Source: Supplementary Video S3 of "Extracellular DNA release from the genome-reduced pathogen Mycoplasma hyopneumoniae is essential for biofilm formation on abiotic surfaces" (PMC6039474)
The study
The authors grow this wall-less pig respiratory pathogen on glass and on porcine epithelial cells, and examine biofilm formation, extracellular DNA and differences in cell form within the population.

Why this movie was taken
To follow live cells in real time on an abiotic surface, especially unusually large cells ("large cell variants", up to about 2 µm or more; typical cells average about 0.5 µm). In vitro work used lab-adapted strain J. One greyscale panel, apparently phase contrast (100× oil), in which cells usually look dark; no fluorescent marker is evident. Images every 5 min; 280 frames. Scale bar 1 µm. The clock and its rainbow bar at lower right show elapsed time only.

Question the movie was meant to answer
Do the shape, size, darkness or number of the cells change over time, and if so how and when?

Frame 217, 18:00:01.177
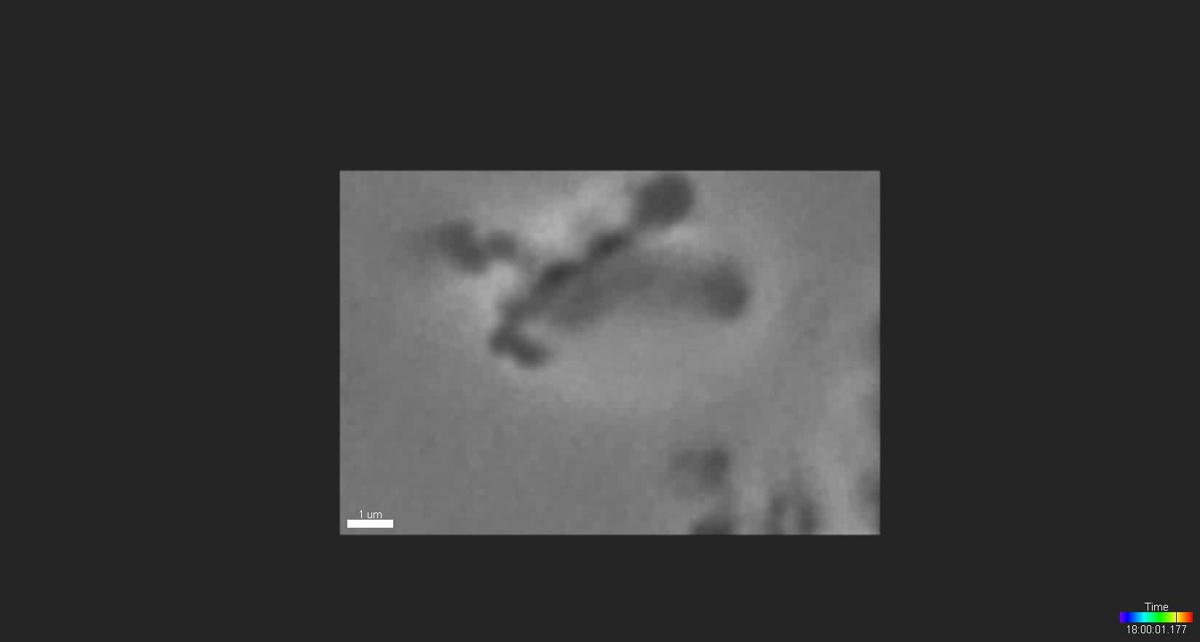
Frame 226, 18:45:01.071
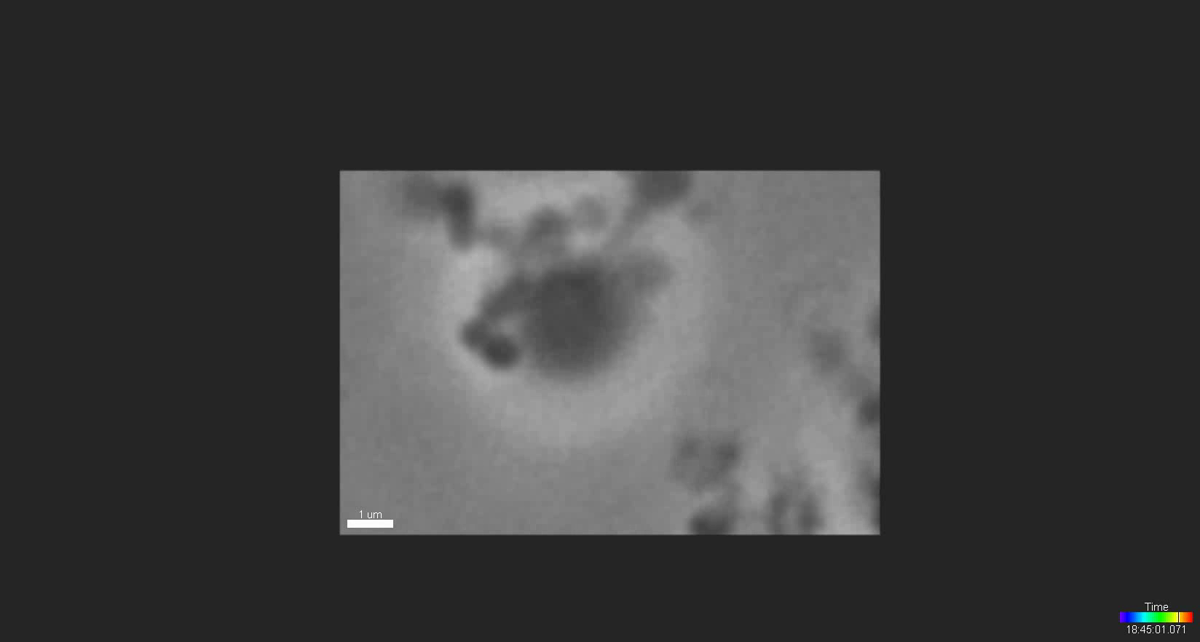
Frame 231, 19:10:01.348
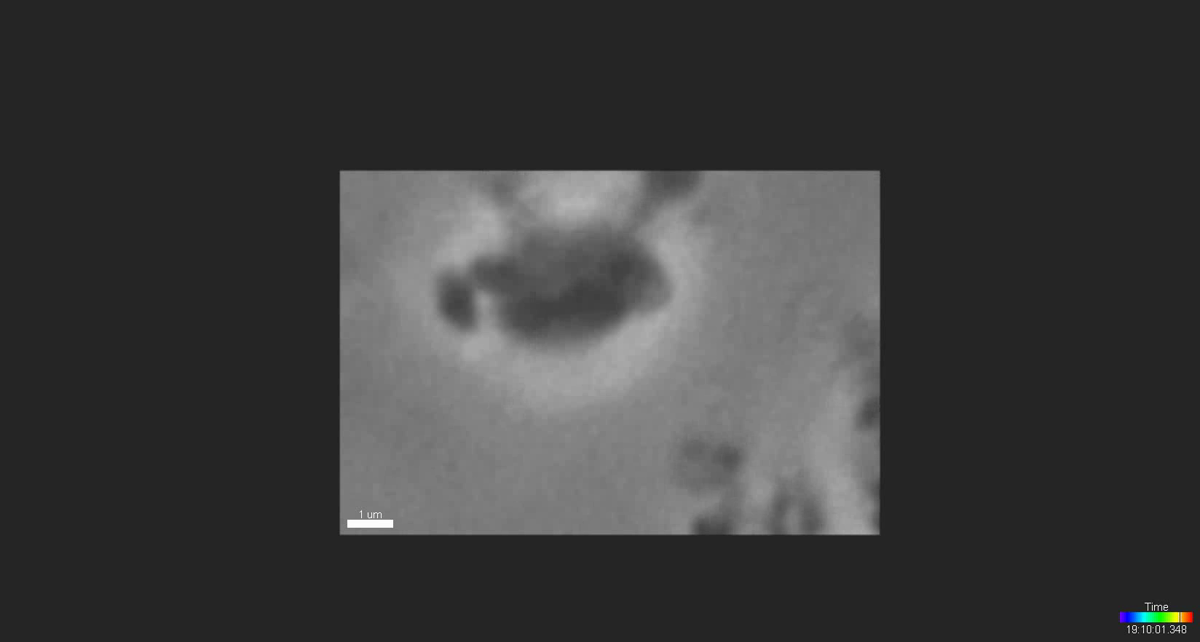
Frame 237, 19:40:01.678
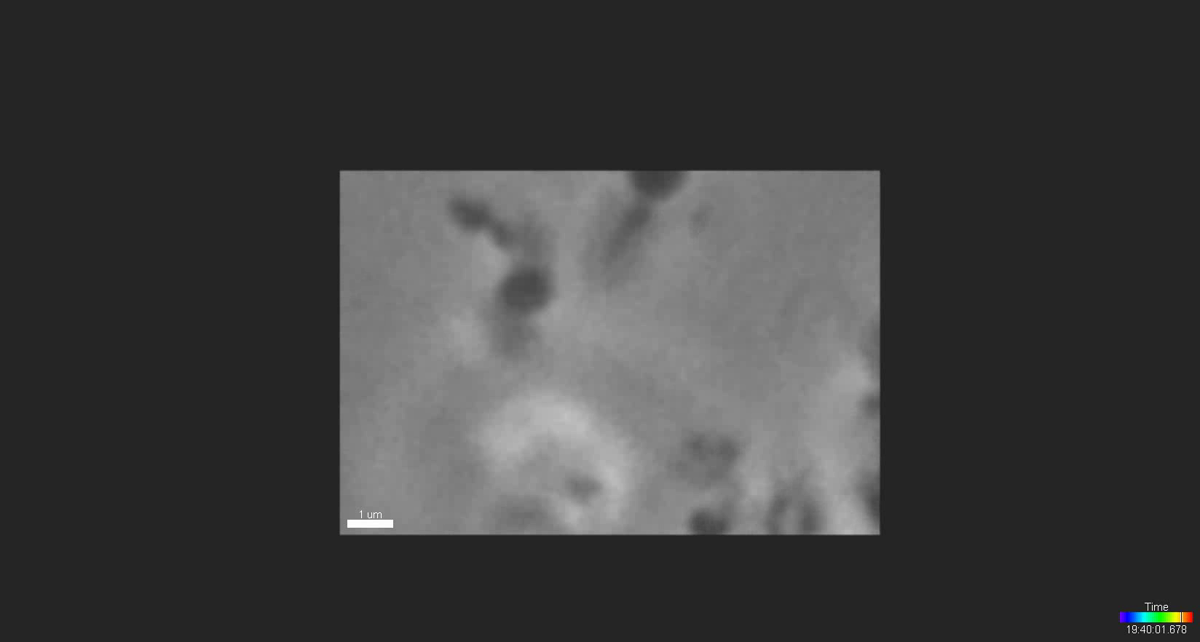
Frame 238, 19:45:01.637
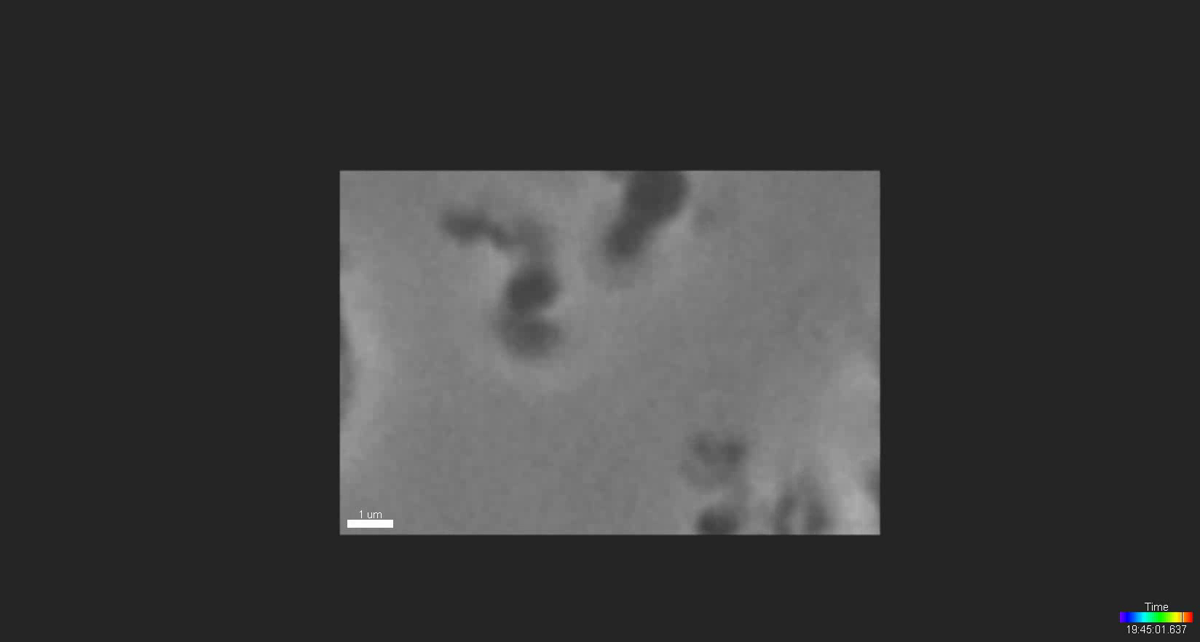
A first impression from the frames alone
The large cell disappears within one 5 min interval while its linked small bodies remain. Seen: a body more than 3 µm across and its halo are present through frame 236 and gone at frame 237. The beaded arm, a 1.1 µm body and the attached cells stay, and no pale ghost of that size is left. Inference: abrupt rupture with dispersal is likeliest. The supplement describes explosive lysis for this video, but the trigger is unexplained, because the known Pseudomonas mechanism works by attacking peptidoglycan, which this species lacks.

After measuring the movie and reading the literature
Vanishing giant cell may have floated away
One giant wall-less bacterium that vanishes between two pictures, published as an explosion, may simply have come loose: the next two pictures show a blurred body of about its size beside the site and then a halo at the edge of view.

What cannot be tested comes first: no dye, no pictures between 5 min points and no wider field exist for this event. It is one cell, once.

Mycoplasma hyopneumoniae has no cell wall and sometimes forms giant cells. Here one grows, sends out beaded arms, and after about 19.6 h is gone within one interval. The paper calls this explosive lysis; the first reader agreed, noting that no ghost remained.

The loss is real. Dark area at the site halves, 9.5 to 4.6 µm², and the compact body falls from 7.9 to 1.0 µm². Neighbouring cells stay sharp and in place. Arms and small bodies remain; similar arms were visible by frame 222, so they need not be new vesicles.

The claim that nothing of that size is left does not hold. Frame 237 shows a bright, blurred ring-like body at least 3.2 µm across below the site, and frame 238 a dark rim with a 6 µm halo on the left edge. Foreign bright transients over 2 µm² occur in only 2 of the other 278 frames, but in both frames after the loss. The inference I prefer is that the cell came loose and drifted off.

Three facts favour it. The body had already faded from view at frames 218-222 and returned by 226, by defocus or flattening, so fading here need not mean death. Large bodies can come and go between frames: one is present only in frame 92, and in Video S1 a whole large cell arrives between frames 8 and 9. In 2 of 2 sister movies a lysing cell pales in place: in S1 core contrast falls from 50 to 30 in one interval and to about 12 later at similar diameter, and the ghost stays to the end; in S2 the ghost stays, then crumples. The S3 cell was still dark (contrast 38) and left no ghost.

Against it: bystanders exist, including large aggregates in S1; smaller foreign or tethered material is common (72 of 280 frames over 0.5 µm²); the patch in 237 contains specks that could be debris; the interior was mottled beforehand; and no movie follows a large cell leaving. I put detachment at 58%, lysis in place at 25%, lysis then drift at 13%.

The known Pseudomonas mechanism does need peptidoglycan and takes seconds, so the reader's puzzle is fair, but this movie does not establish the event it would explain. The disappearance is already published; what is added is a caution about one example.

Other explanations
1. Explosive lysis in place, as published: about 25%. For: abrupt loss, deformation, mottled interior; the authors may have seen a wider field. The patch in 237 could be its debris cloud. Against: no in-place ghost, no pale stage (contrast 38 in 236, versus 10-18 for the settled ghost in S1), and the edge body in 238 needs a second cause.
2. Lysis or partial collapse, then the remnant drifts off: about 13%. Fits the mottling and the ring in 237; cannot be separated from detachment of an intact cell without a permeability dye.
3. A passing aggregate knocked or carried the cell off: about 3%. Aggregates cross S1.
4. Focus, stage or splice artefact: about 1%.

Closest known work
Nearest: PMC6039474 (source, opened): same movie and event, reported as explosive lysis. What is left as new is only the two follow-on bodies, their base rate, the earlier reversible fading, and hence doubt about the label.
PMC4834629 (opened): Pseudomonas explosive lysis, rod-to-round in under 5-10 s, 86% of round cells live under 60 s, endolysin on peptidoglycan, dye-confirmed DNA release. Here no wall, no dye, 5 min sampling.
PMC6261642 (opened at passages): Mycoplasma vesicles reported as coming from living cells, not lysis; different scale and method.
PMC6283846 (opened at passages): same species; my search words found nothing relevant.
PMC10710452, PMC8289217, PMC8131026, PMC3368840, PMC4937208 (titles and abstract openings only): lysis in walled bacteria, L-form vesicles, M. mobile detachment under force; none seen to treat LCV detachment.

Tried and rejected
First crops missed the top 65 px of the panel; redone on the whole panel. The S1 ghost measure failed on the border and was redone. S2 segmentation merged neighbours, so only its fall in core contrast between frames 50 and 51 (66 to 43) is used, with the pictures. Base rate of bright transients was counted, but no p value is given because the event was chosen after looking and the transient detector also picks up the large cell's halo (226-228). Could not be run: tracing the body between frames, a focus series, a dye test, debris counting, a wider field. Integrated darkness was not used as mass because halo and defocus break that link. Supplementary Fig. S4 could not be opened.

